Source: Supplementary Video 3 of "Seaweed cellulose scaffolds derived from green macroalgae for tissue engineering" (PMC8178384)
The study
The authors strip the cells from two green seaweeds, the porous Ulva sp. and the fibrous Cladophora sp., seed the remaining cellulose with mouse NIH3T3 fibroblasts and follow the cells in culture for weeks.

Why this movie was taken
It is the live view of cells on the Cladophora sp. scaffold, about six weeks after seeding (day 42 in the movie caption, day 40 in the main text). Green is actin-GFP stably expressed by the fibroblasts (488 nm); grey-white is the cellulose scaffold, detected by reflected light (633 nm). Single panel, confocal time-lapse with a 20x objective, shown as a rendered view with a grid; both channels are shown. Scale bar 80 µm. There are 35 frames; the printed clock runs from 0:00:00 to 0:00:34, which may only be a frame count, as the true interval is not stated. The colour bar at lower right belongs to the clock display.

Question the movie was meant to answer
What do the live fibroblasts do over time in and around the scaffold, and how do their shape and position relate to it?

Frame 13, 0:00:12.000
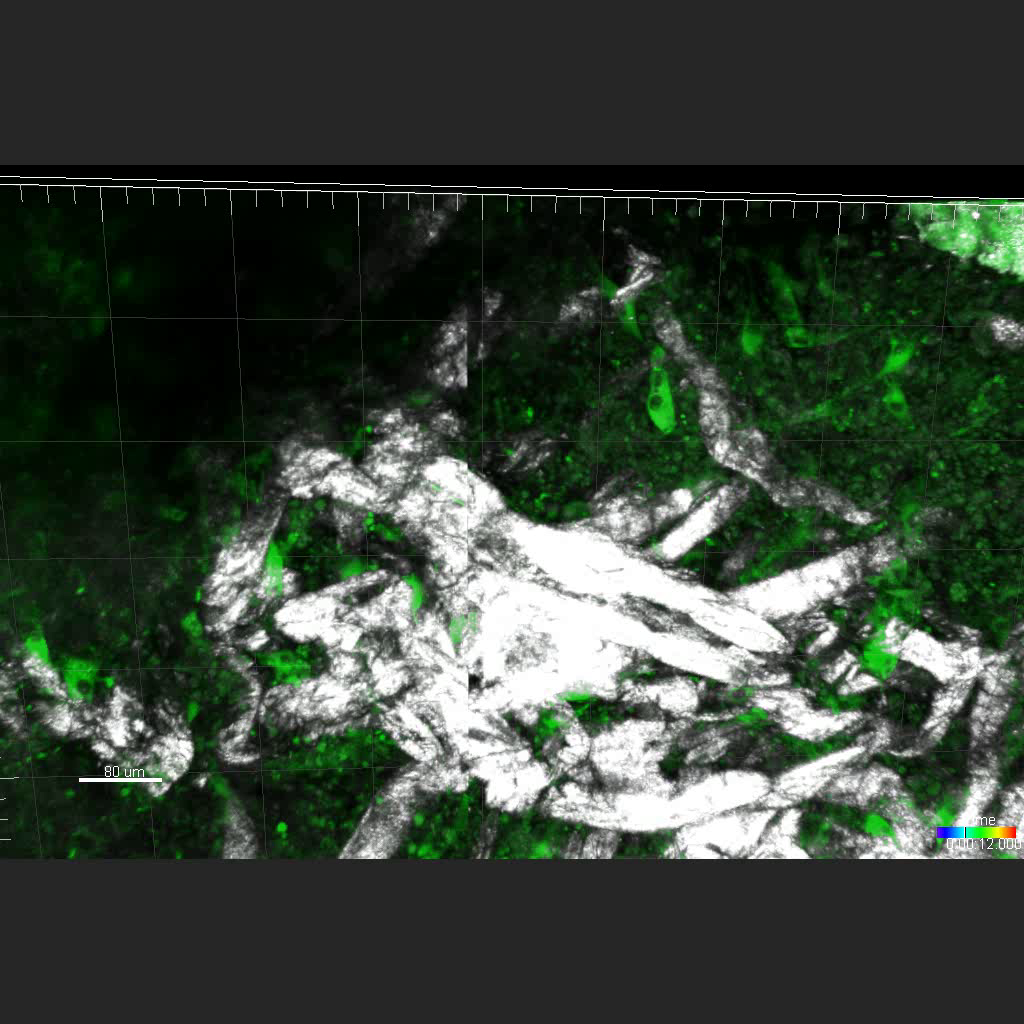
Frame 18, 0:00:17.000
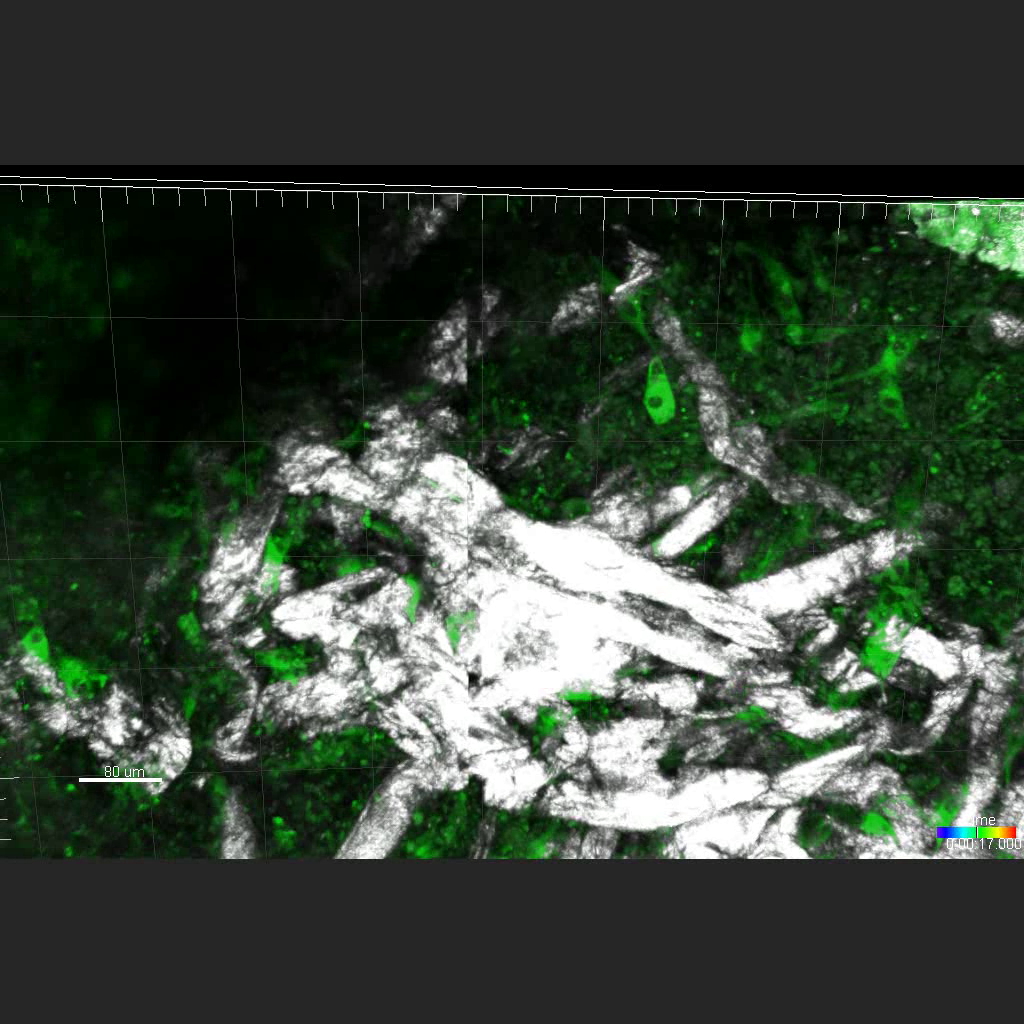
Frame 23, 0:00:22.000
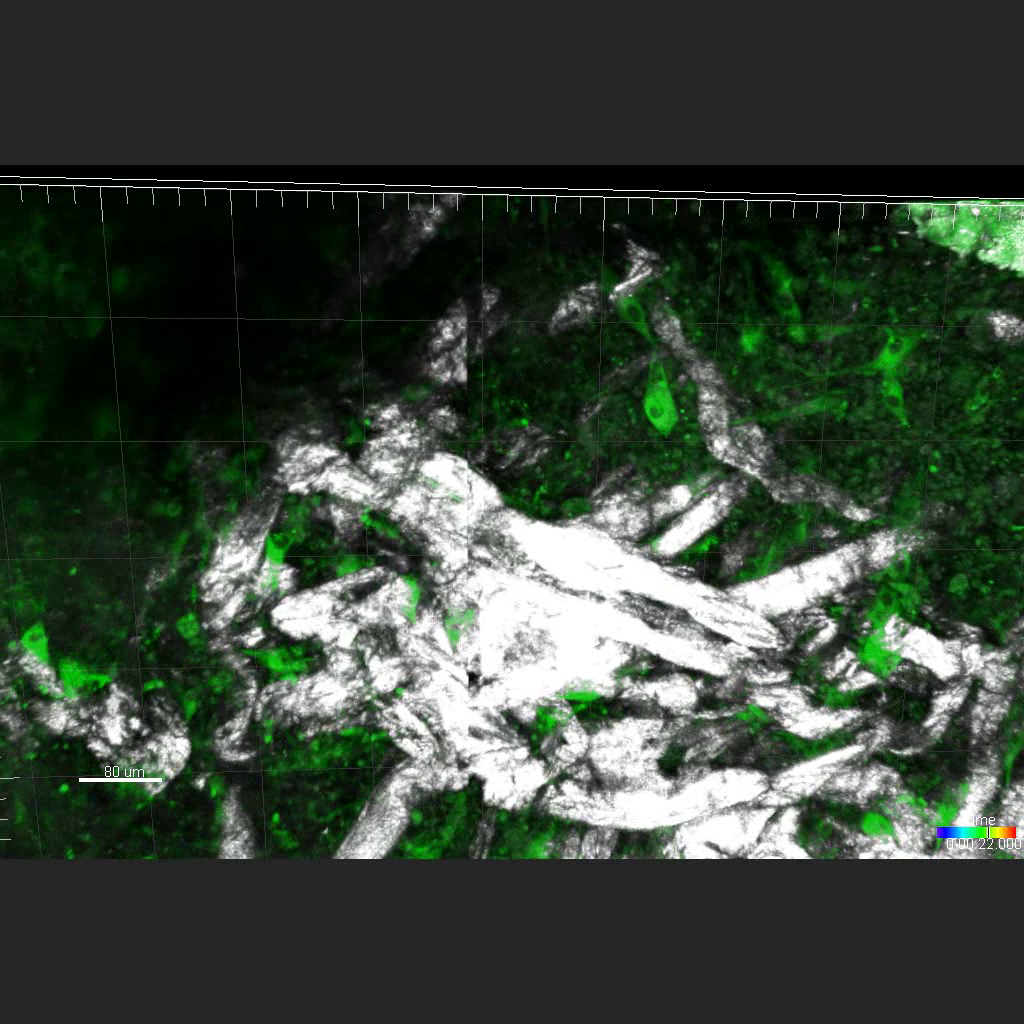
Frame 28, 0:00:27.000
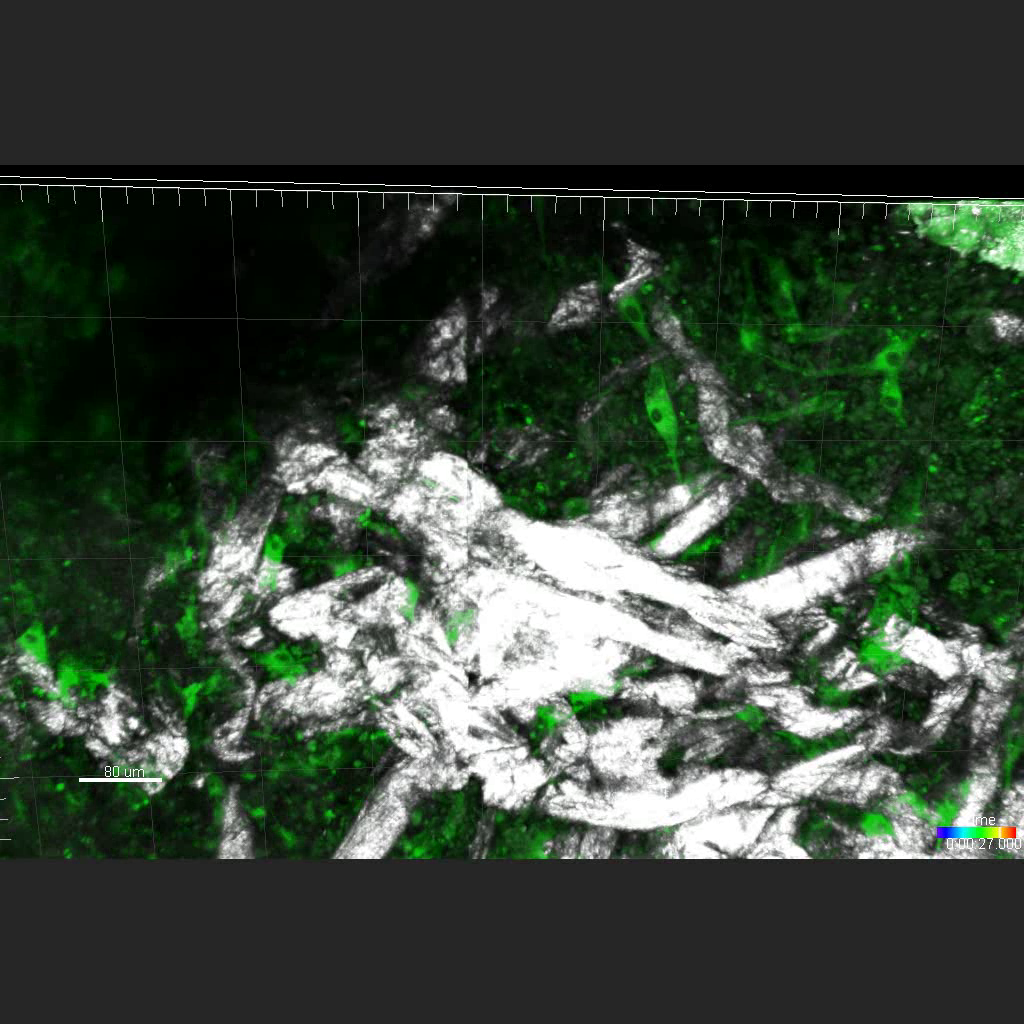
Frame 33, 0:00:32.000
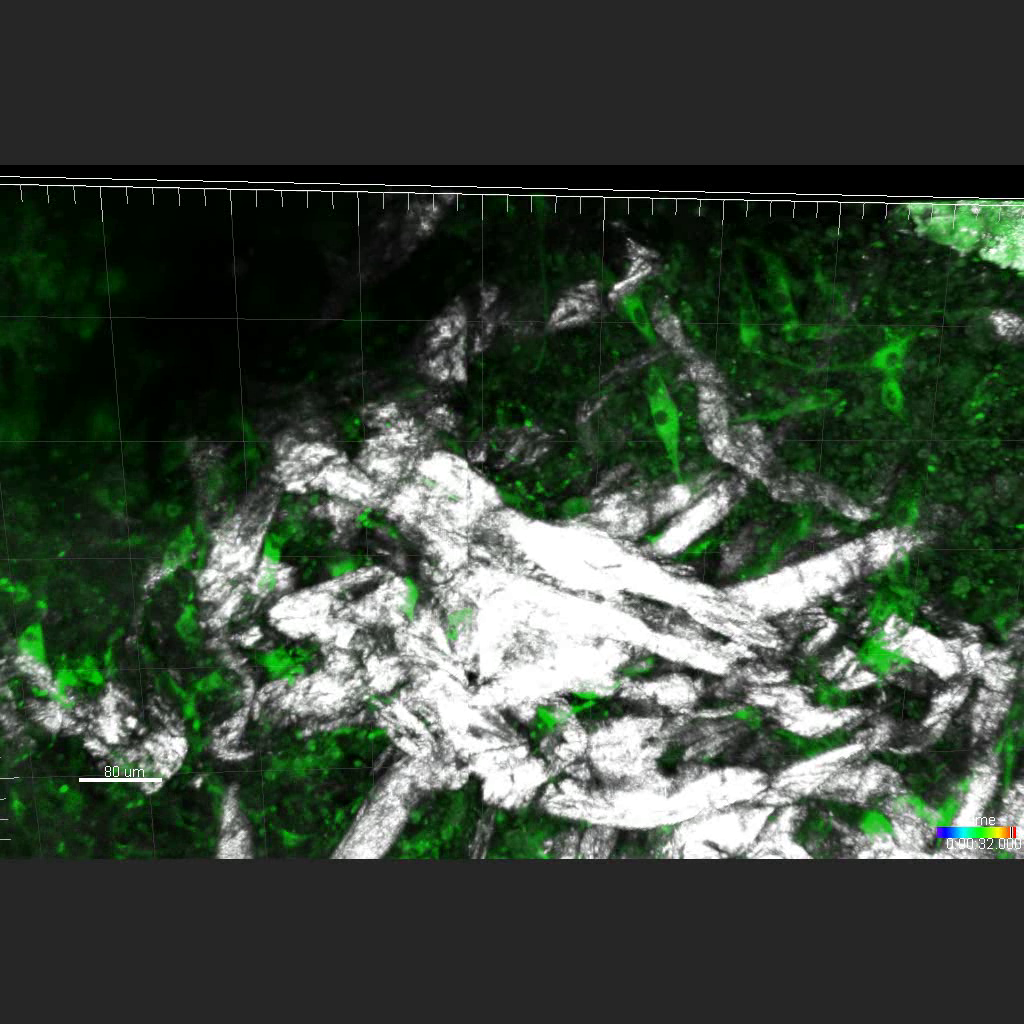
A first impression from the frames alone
Gap fibroblast shortens, re-extends, then sends a slender arm onto a filament end while its probable nucleus stays nearly still. Seen: the cell is a compact teardrop around frame 18 and longer by frame 23. A thin arm appears from its broad end around frames 24-26, reaches the filament end by about 28 and is still there at 35. The round actin-poor area follows the earlier lengthening but barely moves during arm growth, and cellulose near the arm is almost steady. Established: fibroblasts extend and retract processes and can polarise without moving the nucleus. Inference: the cell switches between contraction and reaching, and may hold on bare algal cellulose without committing to migrate. This is the clearest reshaping in the movie that relates to the scaffold.

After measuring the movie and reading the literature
Fibroblast reaches across gap to algal fibre
One mouse fibroblast in a gap of a seaweed-cellulose mat shortened, lengthened again, and put out a thin arm about 80 µm long that met and ran past a fibre end in the image while its presumed nucleus barely moved, a real but well-known kind of fibroblast behaviour.

The reshaping is real, in one cell and one event. In the green-only twin of this movie the fibroblast in the gap measures 94 px along its long axis at frame 13, 70 px at frames 16-18 and 83 px at frame 22. No arm is visible through frame 23. A thin actin-rich arm then leaves the broad lower end; its tip advances from y 454 to 471 to 486 in frames 24-26 and reaches about 515-520 by frames 28-29. It is about 80 µm long.

The dark round area, probably the nucleus, moves 9.8 px during re-lengthening, 1.4 px while the arm grows, and 6.5 px from frame 24 to 35. The filament end drifts at most 0.4 px. The first reader's account holds with two corrections. Contact in projection comes at frames 26-27. And the arm does not end there: without the reflection channel it runs about 30 px further and splays. Saturated white cellulose hides this in the merged movie.

It is not special to this cell. None of 400 random lines changed as much, but 3 of 1500 did in a larger test, all on a second cell that also puts out a new process.

The tests that would settle the interpretation cannot be run: there is no depth, adhesion marker, nuclear marker, drug or known interval. Extension with little nuclear movement is seen. Holding on to cellulose, contraction and a decision not to migrate are untested, and the last is doubtful, since the rear retreats and the nucleus creeps forward.

Could the arm have come into view from another depth? Some evidence leans that way: summed green of the segmented cell rises about 30% between frames 23 and 28, and nearby texture dips slightly at frames 24-25, next to a probable video keyframe. Against it, the scaffold holds still, no general burst of new lines appears, and the arm lengthens base first. I put it at about 15%.

Earlier frames hold a curious possibility, a nucleus passing through a neck, but vacuoles or a depth change are at least as good.

The paper says its time-lapses show slender protrusions forming and cells bridging fibres, and Fig. 5F includes this cell with its arm; Fig. 4 shows fixed cells only. It does not describe this sequence. Fibroblasts, NIH-3T3 included, are known to send thin free extensions that engage fibres and overhang them (PMC7374753), and to extend and retract on the spot in collagen (PMC2764386). What remains new is one example on algal cellulose.

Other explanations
1. The arm, or part of it, existed at another depth and came into view (about 15%). For: summed green of the segmented cell rises about 30% from frame 23 to 28; masked background correlation near the arm dips to 0.961 at frames 24-25 against 0.965-0.987 for neighbouring pairs. Shifts of plane or rendering do occur earlier (frames 16-17: scaffold shift 1.2-1.6 px). Against: the dip is smaller than at frames 12-13 (0.949) and 16-17 (0.943) and falls on a probable keyframe; scaffold correlation stays at 0.98 or above over frames 23-28; no widespread burst of new lines appears (3 of 1500, all on one other cell); the arm appears base first.
2. The process belongs to a second cell (about 3%). For: green haze and thin filaments lie near the filament end before frame 24. Against: growth starts at and is continuous with the body.
3. Drift, compression or display artefact (about 2%). Against: seen in two separately rendered movies and persists for 12 frames.
4. Active bridging with attachment and traction: a stronger version of the main reading, untested; no fibre deflection seen.

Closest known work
Nearest: PMC7374753 (opened): fibroblastic cells, NIH-3T3 included, extend free-swinging 'twines' that need no pre-existing fibre, engage neighbouring fibres and keep growing past them. Same: reach across a gap and overshoot. Differs: lateral twines on aligned suspended nanofibres with attachment and fibre deflection shown; here the arm leaves the cell pole and no deflection is seen. Left as new: only one example on Cladophora cellulose, with nuclear position measured.
PMC8178384 (source, opened): same movie, general claim of slender protrusion formation.
PMC2764386 (opened): fibroblasts in collagen extend and retract 'on the spot' without net locomotion; different matrix, fibre displacement measured.
PMC9982589 (opened): protrusion, stick-slip motion and nucleus-body coupling on suspended fibres; related.
PMC4026483 (opened): NIH3T3 in apple cellulose; passages read show fixed or stained cells.
PMC11677820 (opened): decellularised macroalgae with dermal fibroblasts; no protrusion dynamics in passages read.

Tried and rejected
Scaffold drift as the cause of reshaping: rejected for frames 18-35; for frames 13-17 a 1.2-1.6 px jump is far smaller than the 24 px shortening. First nucleus search jumped off the cell at frames 14, 15, 23, 25 and was replaced by a local tracker. Automated tip stalled at y 487 in haze (frames 27-28) and later often hit the path end (y 525); not used. Random-line test repeated with 1500 lines: 3 exceeded the arm, all traced to another cell's new process, so uniqueness in the field was dropped. Static contrast alone does not mark the arm before frame 24 off from background (13-18 against a 95th percentile of 31), so a very faint earlier arm cannot be excluded. Movie 2 arm profile inconclusive. Searches found no single-cell arm growth on algal cellulose.

